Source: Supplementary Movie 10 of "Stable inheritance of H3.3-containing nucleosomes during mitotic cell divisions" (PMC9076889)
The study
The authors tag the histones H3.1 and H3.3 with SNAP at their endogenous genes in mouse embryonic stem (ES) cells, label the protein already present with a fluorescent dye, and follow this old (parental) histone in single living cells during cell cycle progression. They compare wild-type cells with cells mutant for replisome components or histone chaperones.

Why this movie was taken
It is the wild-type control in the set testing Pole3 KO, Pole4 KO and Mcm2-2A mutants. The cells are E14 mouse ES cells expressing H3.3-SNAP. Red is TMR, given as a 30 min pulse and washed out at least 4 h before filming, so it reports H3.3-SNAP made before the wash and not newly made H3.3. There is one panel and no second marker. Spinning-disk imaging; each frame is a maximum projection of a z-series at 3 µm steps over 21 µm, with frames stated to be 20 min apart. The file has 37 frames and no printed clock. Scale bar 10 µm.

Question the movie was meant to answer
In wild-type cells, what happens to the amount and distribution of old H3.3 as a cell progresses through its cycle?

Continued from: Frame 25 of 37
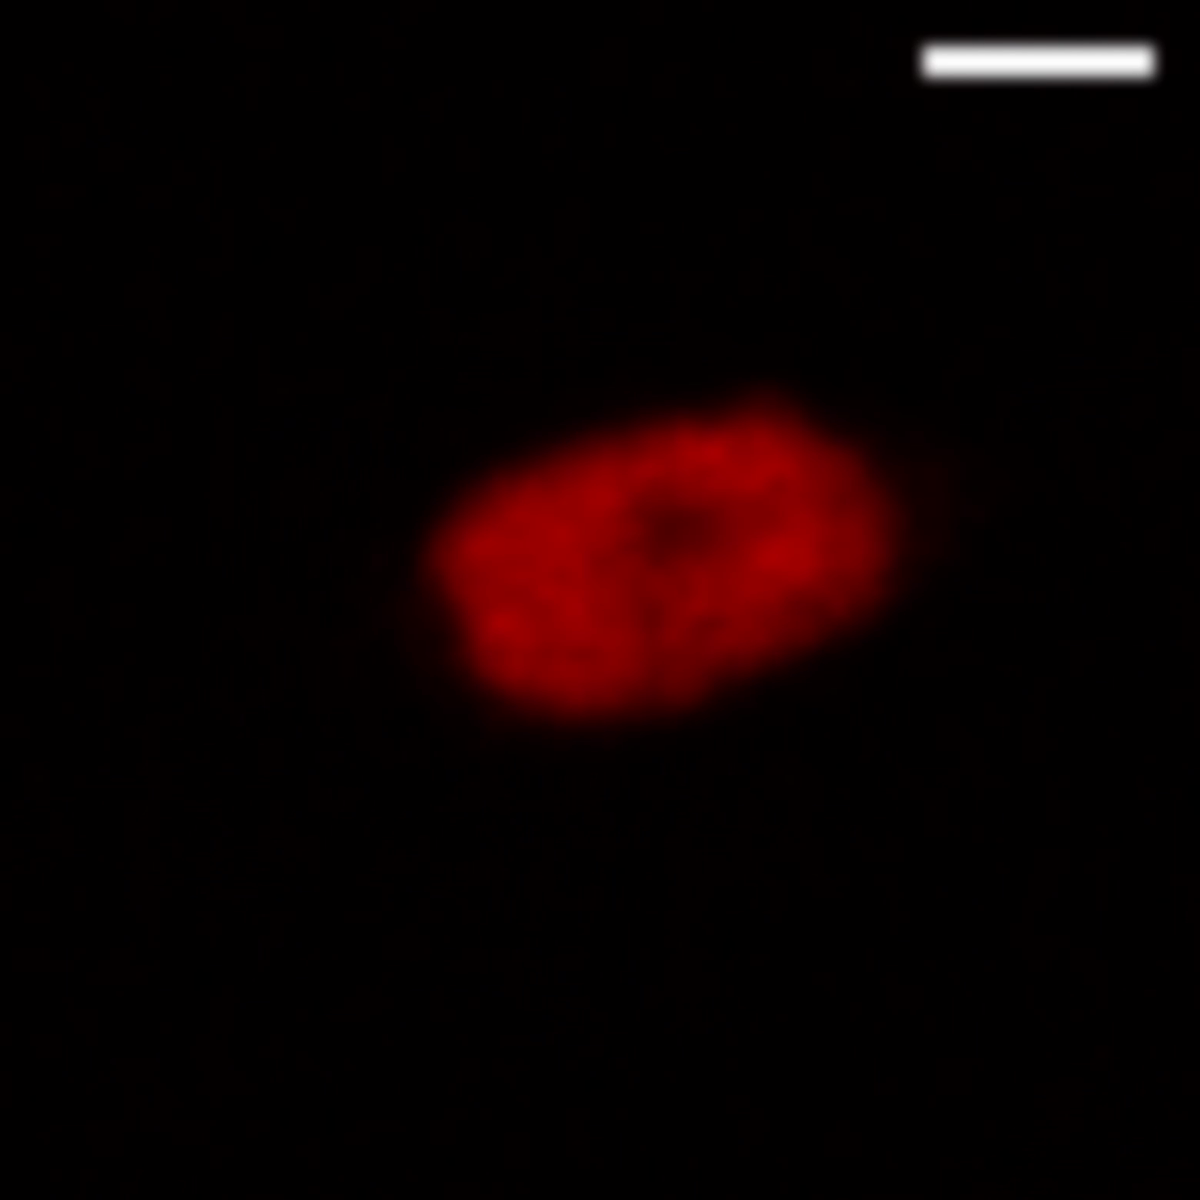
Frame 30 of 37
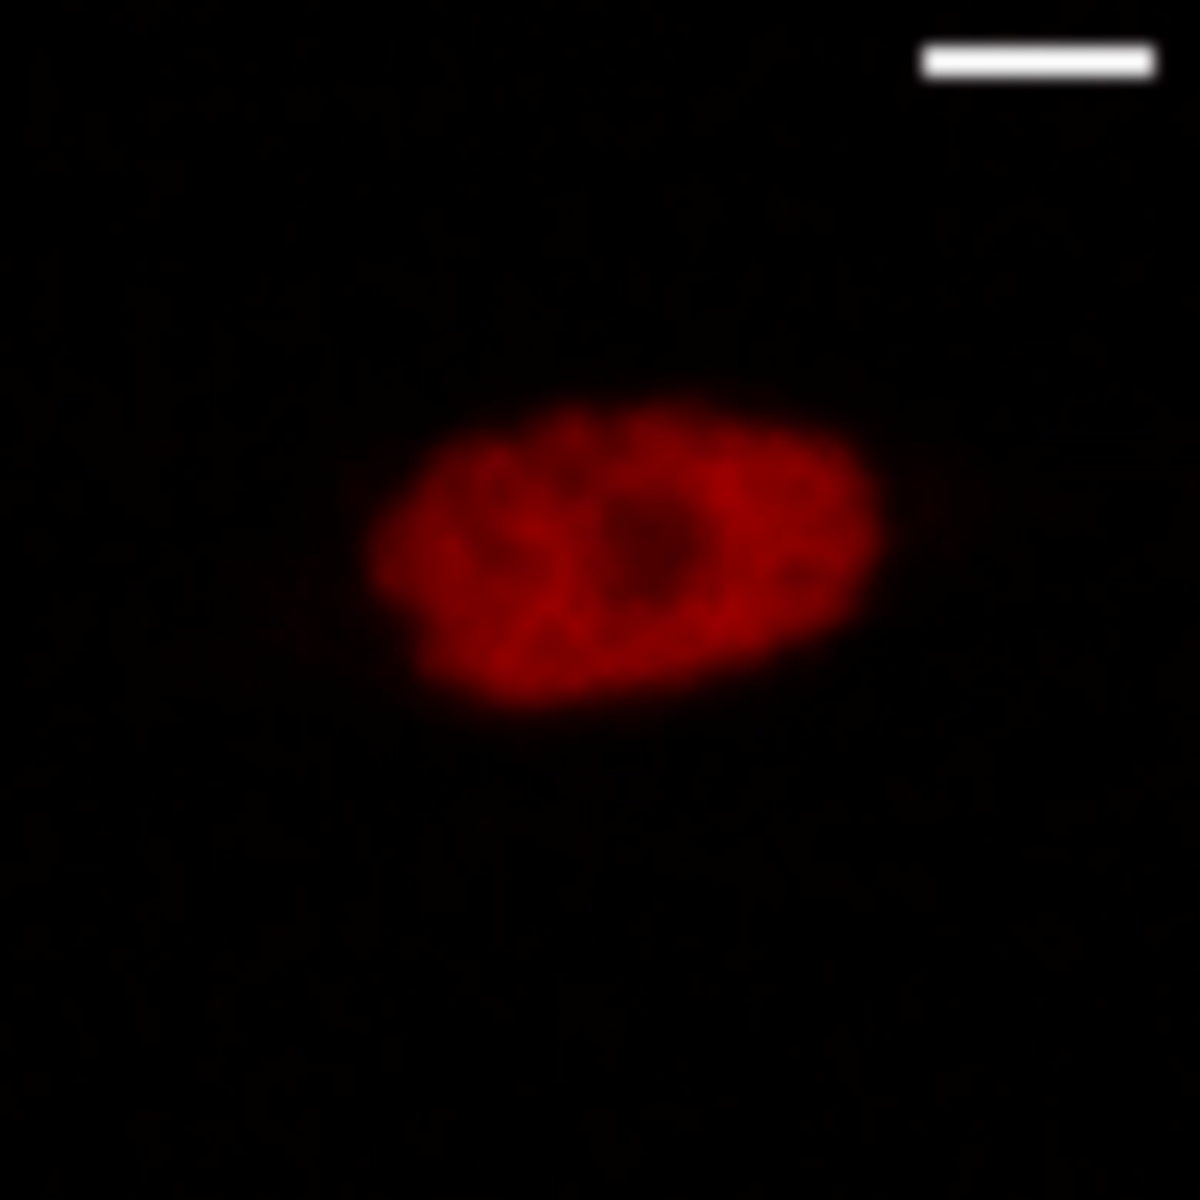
The cell is still in interphase nearly 10 h into the movie, and old H3.3 stays in its chromatin while the nucleus repeatedly changes shape. The nucleus broadened from about 20 by 12 to 20 by 16 µm within 20 min, rounded up by about an hour, stretched to about 25 by 11.5 µm, and is now about 21.5 by 12 µm. During the stretch it moved roughly 7 µm along its long axis, then about 10 µm back, probably pulled by cytoskeletal forces or neighbouring cells. Puncta trailing behind it were gone 20 min later, again favouring dye-containing vesicles. TMR dimmed as the nucleus spread and largely recovered as it narrowed, so lasting H3.3 loss is small at most.

The main probable nucleolus persisted and is now a round gap about 5 µm wide, supporting overlap, not disassembly, as the reason it shrank earlier. H3.3 chromatin looks coarser, with dark lanes and small gaps. Early condensation is possible, but similar coarsening reversed before, and no chromosomes are distinct.

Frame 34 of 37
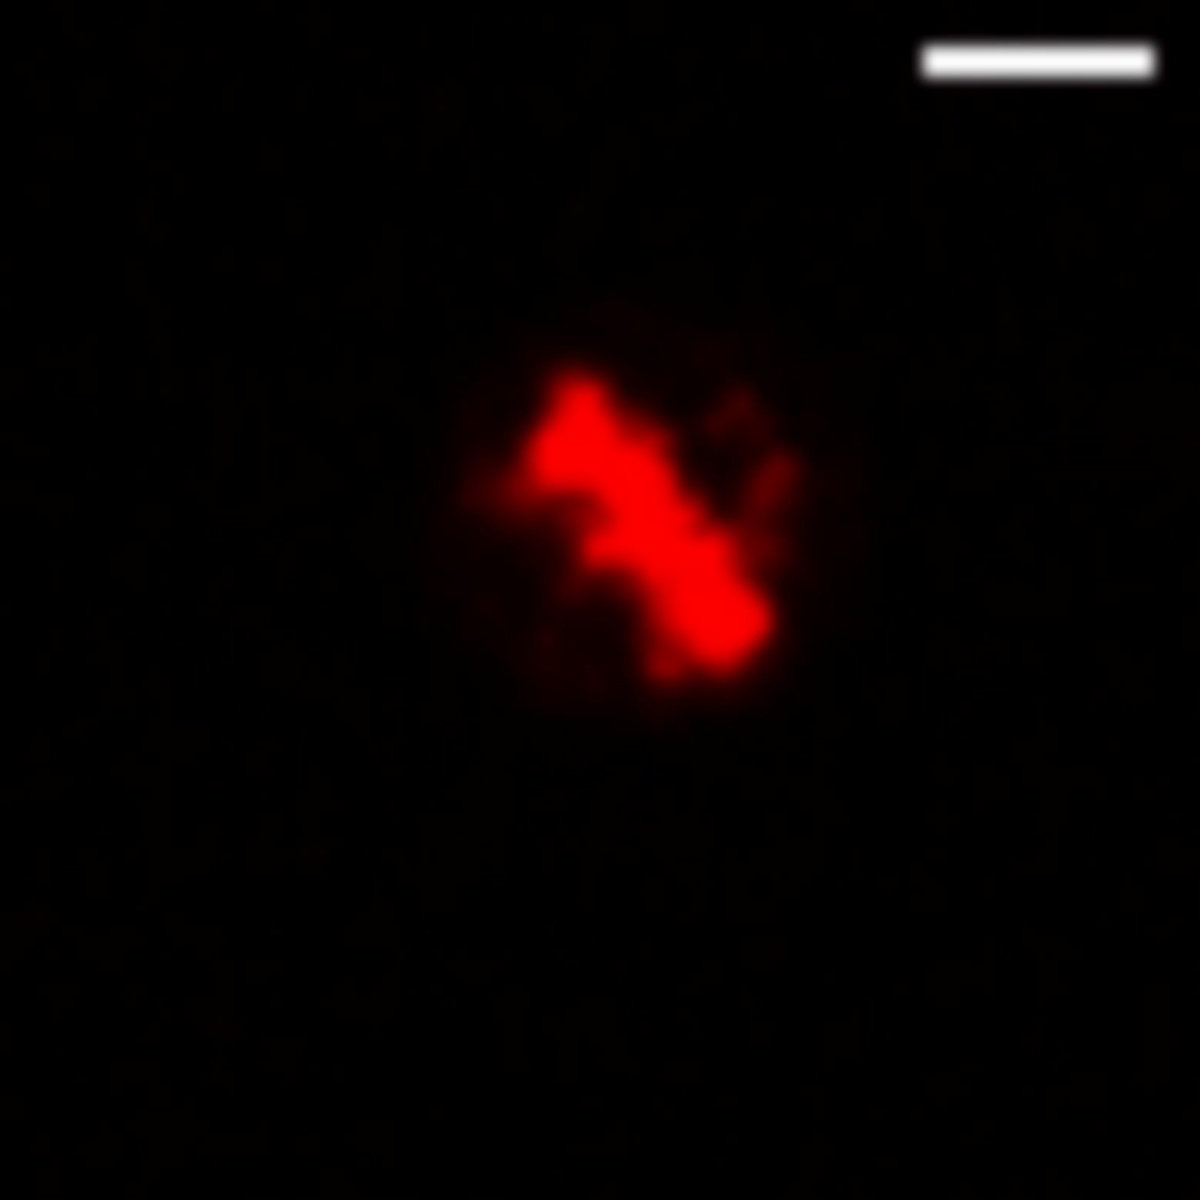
The cell has entered mitosis and carried its old H3.3 onto condensed chromosomes. For 40 min the nucleus kept its interphase outline and nucleolar gap, but the contrast between H3.3-rich and H3.3-poor patches rose a little in each frame and ended above its earlier fluctuations, so slow early condensation may already have begun. Then, within 20 min, it rounded to about 19 by 14 µm and its chromatin became clearly mottled, with the gap still present, probably prophase. By about 11 h that gap and the nuclear outline are gone, and the chromosomes form a ragged bar about 14 by 4.5 µm, a metaphase plate seen edge-on or late prometaphase. Spindle microtubules, unlabelled here, would align them.

TMR is much brighter because condensation packs the same histones together; much of the plate is saturated, so total H3.3 cannot be judged. Much dimmer material beside one face of the plate may be unaligned chromosomes or dye-containing vesicles.

ES cell cycles in serum last about 11–14 h with a G1 of about 2 h (PMC6541595), so this cell probably replicated on camera while retaining most old H3.3.

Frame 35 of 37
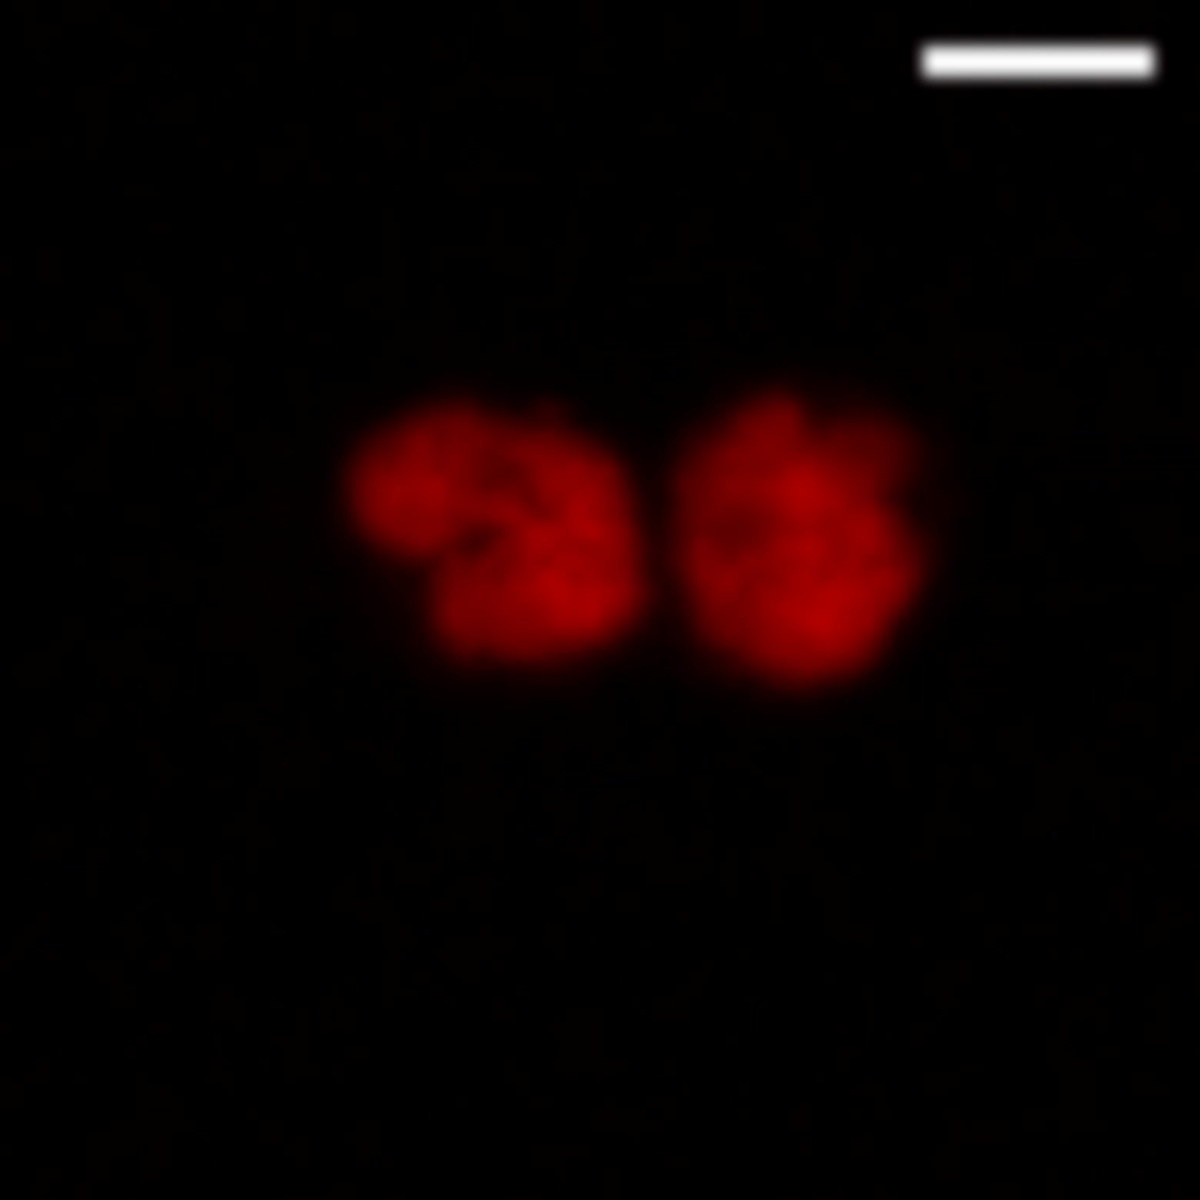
The cell has divided its chromosomes and passed old H3.3 to both daughters, whose chromatin is already decondensing. In the 20 min after the plate, anaphase fell between frames, leaving two nuclei about 12.5 µm apart, each roughly 11–14 µm across. Because H3.3 stays bound to mitotic chromosomes, each daughter inherits label along with its chromatids. Projected TMR summed over each nucleus differs by only about 1%, and the two together roughly match the mother before mitosis, which fits equal sharing, although a maximum projection does not give exact totals.

The daughters are probably in late telophase or very early G1. TMR is far dimmer than on the plate, as unpacking and halving the stock would predict, so loss of histone is not needed to explain it. One nucleus is notched and the other lobed, probably because the chromosome mass is still expanding and nuclear envelopes are re-forming. The lobe is dimmer than the nucleus that bears it, so it may be dye-containing cytoplasm instead. Dark gaps may be early nucleoli or simply the folds.

No labelled bridge or separate micronucleus is visible, so segregation looks clean at this resolution. Cytokinesis itself is unlabelled.

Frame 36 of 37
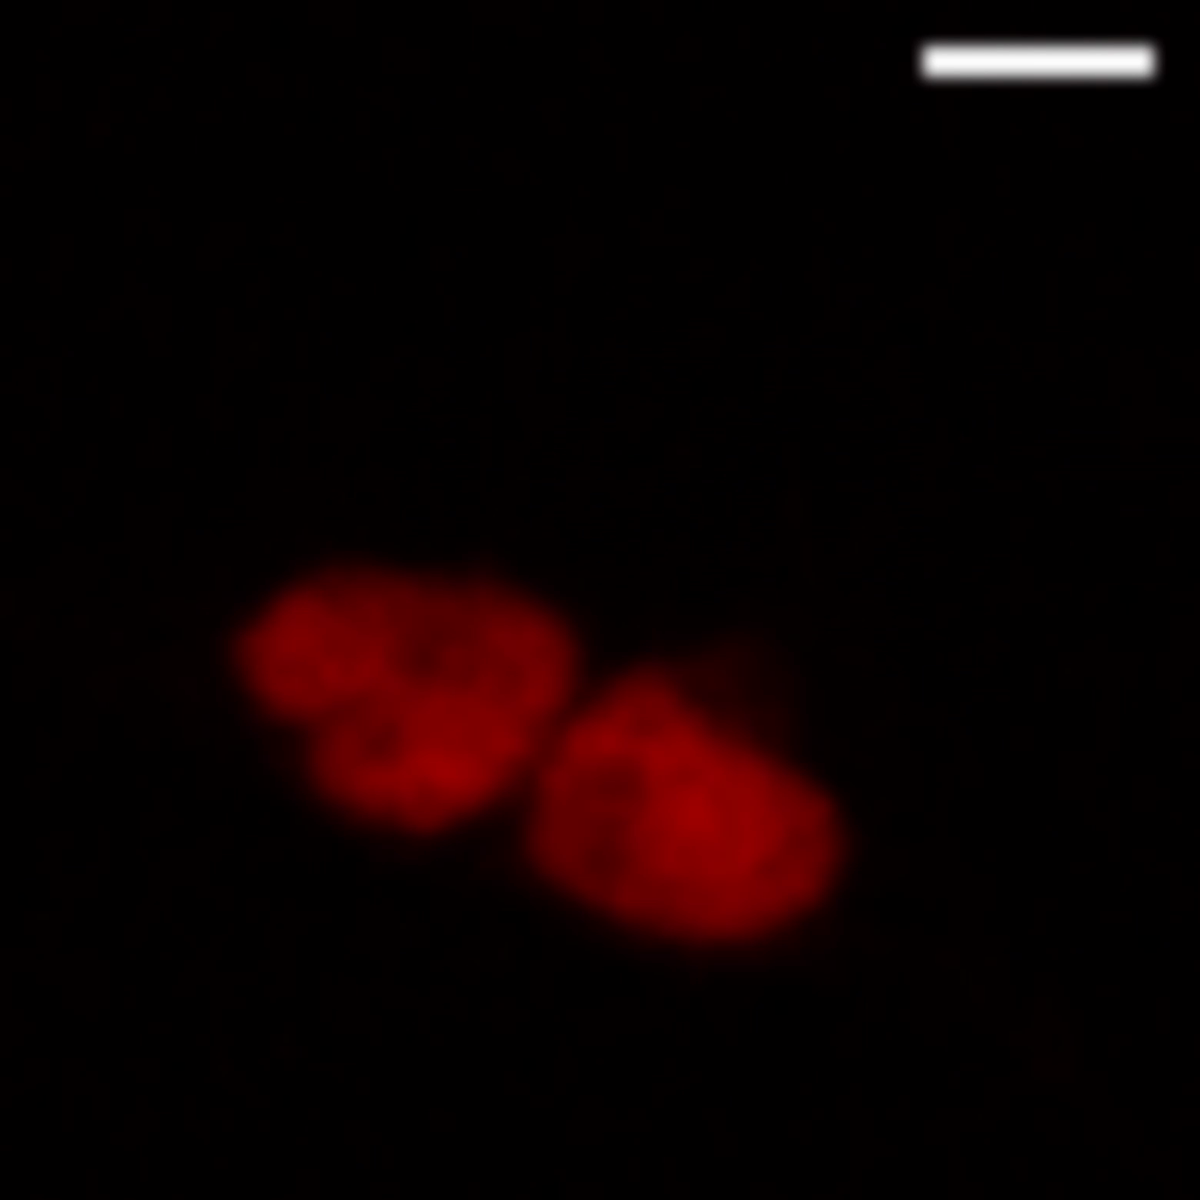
Both daughters are rebuilding interphase nuclei, probably in early G1, and each keeps the old H3.3 it inherited. The nuclei have lengthened, from about 14 to 14.5 µm in the notched one and from about 12.5 to 13.5 µm in the other, with projected areas up by roughly 5–10%, and their outlines are smoother, with the deep notch in one now shallow. After mitosis in other cells, chromatin unpacks and import through new nuclear pores swells the nucleus, which would fit. TMR is about a tenth dimmer in both while their summed signal barely changes, as expected if the same histones spread out, and the two remain similarly bright, supporting roughly equal sharing.

Separate darker gaps of about 2–3 µm now lie within each nucleus, most likely re-forming nucleoli, which makes simple folds less likely.

The pair moved about 10 µm and rotated by roughly 20° with its spacing nearly unchanged, so the daughters may still be joined by a midbody, unlabelled here. Only faint haze remains where one nucleus had a dim lobe; that lobe may have been cytoplasmic dye rather than chromatin.

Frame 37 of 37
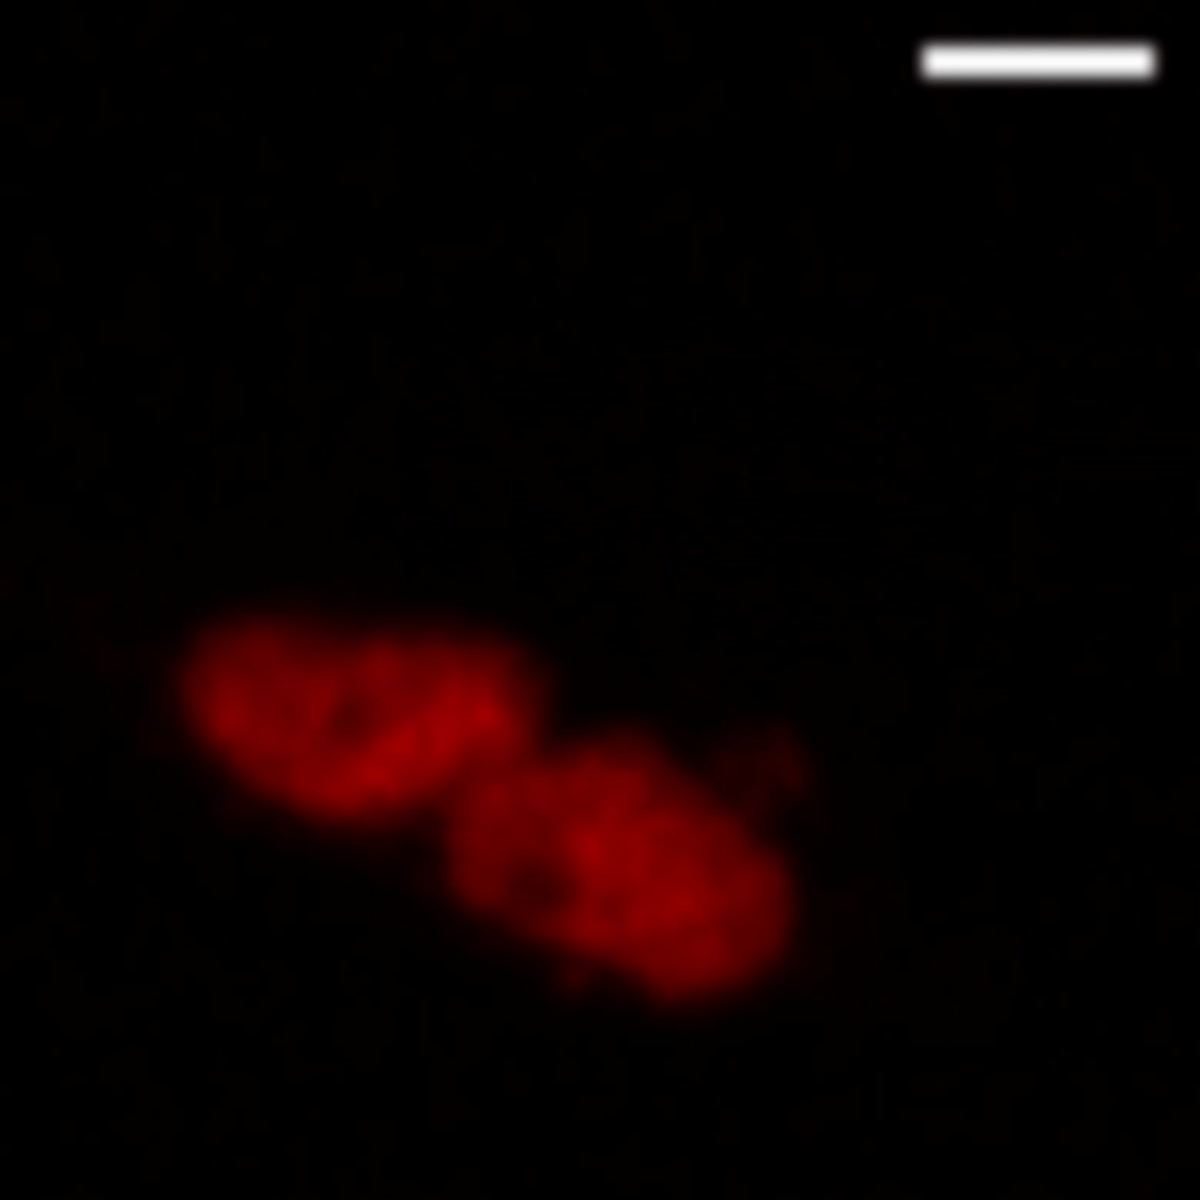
Both daughters are probably in early G1 and keep their inherited old H3.3, while their soft nuclei elongate rather than clearly grow. Over 20 min the nuclei lengthened to about 15 and 16 µm and narrowed, most clearly in the daughter that was notched, whose notch has now smoothed out. Projected area did not rise, so continued swelling is not supported; cell re-spreading or turning could explain the new shapes.

TMR remains similar in the two nuclei. A gap of about 3 µm is now clearer in one daughter and a smaller one remains in the other, which fits nucleoli re-forming or merging, though turning could contribute. Spacing stays near 13 µm, so the pair may still be linked. Dim patches outside one nucleus are probably cytoplasmic dye, but a small chromatin fragment cannot be excluded.

Over 12 h, this wild-type cell largely retained its old H3.3 and passed it to both daughters in apparently similar amounts. Individual replicated strands were not resolved, so fork recycling remains an inference.

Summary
This mouse ES cell holds nearly all its labelled H3.3 in chromatin. Because the dye was washed out, label can be kept, diluted or shared, but not replenished. From 0 to about 10.3 h the cell stays in interphase. Its nucleus repeatedly stretches, broadens and shifts, probably under cytoskeletal forces or pushing from neighbours. TMR dims when the nucleus spreads and recovers when it narrows, so most fluctuations reflect geometry rather than histone loss. The nucleus also enlarges in projection, by about a quarter to a third, while TMR per area falls by nearly a third. The signal summed over the nucleus stays within a few percent for the first 7 h and is about 10% lower by 10.3 h. One or two nucleolus-like gaps persist.

Chromatin texture coarsens gradually from about 10 h. At about 10.7 h the nucleus rounds and its chromatin becomes clearly mottled, probably in prophase. By 11 h condensed chromosomes form a plate carrying bright H3.3. By 11.3 h two daughter nuclei are present and decondensing, with anaphase unseen between frames. By 12 h both have smoother, elongated nuclei, re-forming nucleolar gaps and similar TMR, probably in early G1. Replication probably occurred on camera, since ES cell cycles in serum last about 11–14 h with a G1 of about 2 h (PMC6541595), but nothing marks it.

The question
Partly. In this cell, old H3.3 stays in chromatin through interphase, remains on mitotic chromosomes and passes to both daughters in nearly equal amounts. Frames 1, 10, 23 and 30 show broad nuclear retention, with the dimming largely matched by a larger outline. Frame 34 shows label on condensed chromosomes, and frames 35–37 show both daughters labelled. In frame 35 the two daughters differ by about 1% in summed projected TMR, each carries about half of what the mother showed before mitosis, and together they retain roughly nine-tenths of the starting signal.

The total is less certain: maximum projections do not sum fluorescence through depth, the plate was saturated, and slow eviction and bleaching are indistinguishable in the small decline. One cell without a replication marker or resolved sister chromatids cannot demonstrate recycling at forks or strand symmetry.

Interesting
The interphase nucleus changes shape within 20 min, often reversibly (frames 10, 23, 30). This could reflect cytoskeletal pulling on a soft, lamin A-poor nucleus. I am confident of the deformation but not its cause, since turning contributes. Finer z-stacks, cytoskeletal inhibitors and lamin A expression would test it.

H3.3-rich patches often border the nucleolus-like gap (frames 10, 23). They could be perinucleolar heterochromatin supplied through DAXX–ATRX. My confidence is low, because patches come and go and chromatin overlaps in projection. Co-imaging a nucleolar marker and pericentric repeats, with and without ATRX, would test it.

Dim labelled material lies beside one face of the plate (frame 34), then on the outer side of the daughter on that side in all three later frames (35–37), ending at about a third of nuclear brightness. It may be the same material throughout. Similar dim haze surrounds dividing wild-type cells in the study's other movies, so dye-containing cytoplasm or vesicles are most likely, but a missegregated chromatin fragment is possible. I am moderately confident in vesicles for the transient interphase puncta, less so here. DNA, lamin B1 and lysosome markers, plus cells lacking SNAP, would distinguish these.

